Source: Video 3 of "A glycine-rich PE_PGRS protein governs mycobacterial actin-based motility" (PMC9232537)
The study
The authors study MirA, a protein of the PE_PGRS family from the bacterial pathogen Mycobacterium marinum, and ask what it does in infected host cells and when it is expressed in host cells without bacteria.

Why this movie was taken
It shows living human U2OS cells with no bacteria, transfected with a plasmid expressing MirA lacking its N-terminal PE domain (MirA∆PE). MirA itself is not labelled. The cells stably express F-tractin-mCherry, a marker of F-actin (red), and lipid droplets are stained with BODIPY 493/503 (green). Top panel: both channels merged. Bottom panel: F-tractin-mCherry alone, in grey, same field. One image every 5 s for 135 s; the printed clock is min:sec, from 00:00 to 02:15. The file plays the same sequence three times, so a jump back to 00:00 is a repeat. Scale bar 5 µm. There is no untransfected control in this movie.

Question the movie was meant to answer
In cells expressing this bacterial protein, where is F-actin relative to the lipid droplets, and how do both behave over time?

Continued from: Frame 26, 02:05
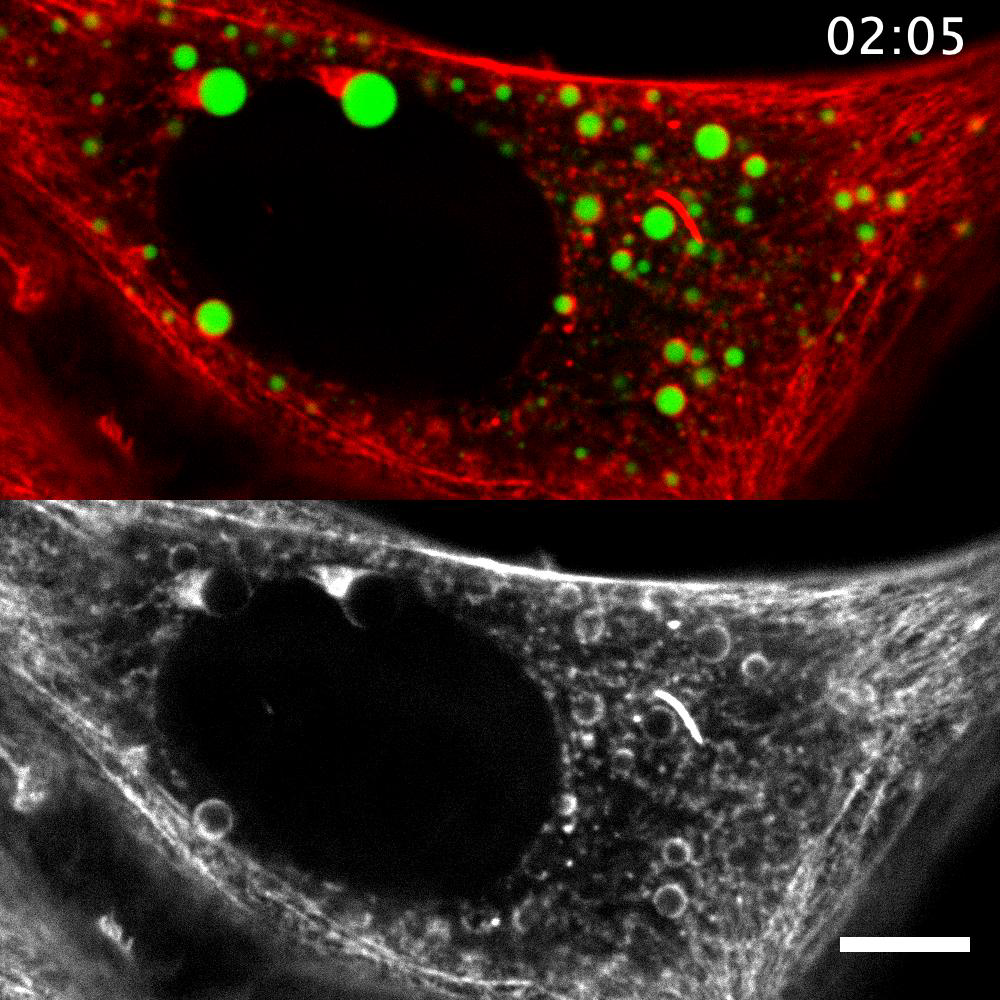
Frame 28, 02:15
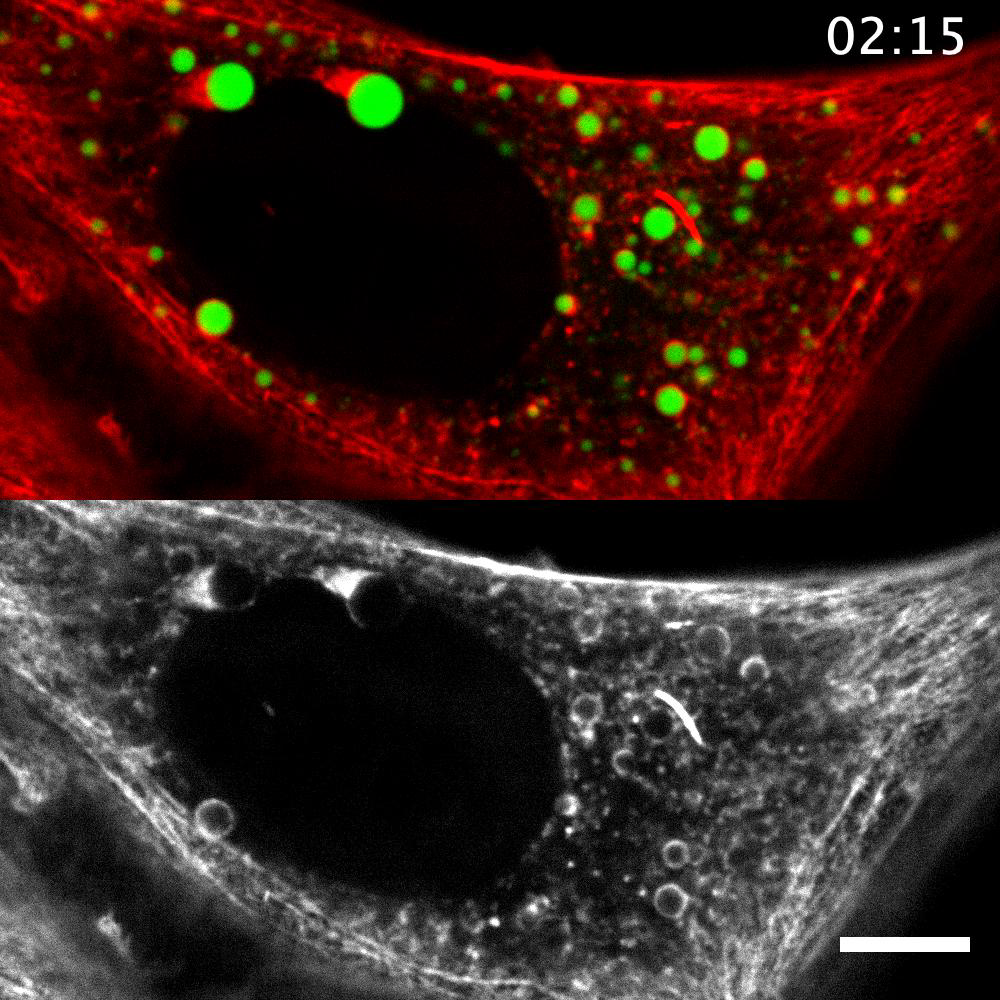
Comet tails keep propelling both large droplets to the end of the sequence. The one farther along the nucleus advanced about 0.25 µm in 10 s and the one behind about 0.35 µm (roughly 1.5 and 2 µm/min), each with dense F-actin against its rear. The one behind veered outward as it met a bulge of the nucleus, so the nucleus probably deflects it. A tail-less droplet beside its tail slipped slightly backward, which argues against shared cytoplasmic flow carrying them now.

The small droplet across the nucleus moved only another 0.25 µm, slowing to about half its earlier rate as its F-actin wedge dimmed and became diffuse. A narrow part of the wedge still reached the droplet's rear. Weaker actin pushing could explain the slowing, but so could the end of a motor-driven run. Another small droplet nearby travelled about 0.5 µm without a visible tail, probably on microtubules, while the evenly ringed droplet stayed put.

A droplet-free actin spot stretched into a short rod, by growth or by turning into the focal plane. A faint F-actin fleck also lies within the nuclear outline, though one plane cannot show whether it is inside the nucleus or just outside it. Localised, one-sided actin thus best explains the large droplets' sustained motion, but attributing it to MirA∆PE still needs a control.

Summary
In this human U2OS cell, F-actin surrounds some lipid droplets evenly and builds one-sided comet tails on the two largest, each about 2 µm across. Both moved head-first away from their tails from 00:00 to 02:15. The one initially away from the nucleus travelled about 6 µm along a curved path, roughly 4 µm/min by 00:25 and nearer 2 µm/min after it turned between about 00:30 and 01:00 to follow the nucleus. The nuclear-edge droplet moved only about 0.4 µm by 00:25, then reached about 2 µm/min, covering about 3.6 µm in all. F-actin stayed densest against each rear while older tail regions lagged, thinned and broke up. Filaments therefore probably assemble at the droplet surface, push it forward and disassemble behind, resembling known bacterial actin propulsion. Evenly ringed droplets mostly stayed put. At least two small droplets also moved with F-actin on their trailing side for part of the time, but others moved without visible tails, probably by microtubule transport or local cytoplasmic motion.

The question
The movie answers where F-actin lies and how the droplets behave clearly, but MirA's role not at all, so overall partly. F-actin forms shells, caps or dense rear tails on many droplets, though not all (00:00, 00:25). The two large tailed droplets move persistently away from their tails (00:25, 01:05, 01:45, 02:15), while the evenly ringed droplet across the nucleus hardly shifts and tail-less neighbours move in mixed directions. This strongly supports actin-driven propulsion, but without actin inhibition or tracking of filament assembly it is not proof. MirA∆PE is unlabelled and there is no untransfected control, so the movie shows neither MirA on droplets nor that it causes actin assembly. In a companion movie from the same study, beads coated with purified MirA wander in cell-free extract while BSA-coated beads stay put, which makes a MirA effect plausible here without testing it.

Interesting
First, only the two largest droplets kept prominent tails throughout, whereas a smaller one went from cap (00:00) to ring (01:05, 01:45) and back to an arc (02:15). Evenly coated beads are known to build actin shells that later break symmetry into tails (PMC2738636), so droplet size or nucleator density may control this step. I am moderately sure of the shape changes, but focus could contribute. Volumetric imaging with labelled MirA, N-WASP and Arp2/3, across droplet sizes, would test this.

Second, the nuclear outline bulges between the two tailed droplets by 01:25 and still at 02:15. Actin-driven droplets may indent the nucleus, or simply follow its existing shape. My confidence is low from one plane; lamin imaging in 3D, before and after Arp2/3 inhibition, would distinguish these.

Third, a curved F-actin rod about 2 µm long persisted throughout beside a ringed droplet, with another small droplet near its end, and moved neither, while tails were remodelled. It may be a more stable bundle or an abandoned tail. Its persistence is clear, its origin unknown; photobleaching and staining for cofilin and bundling proteins would help, alongside untransfected cells.

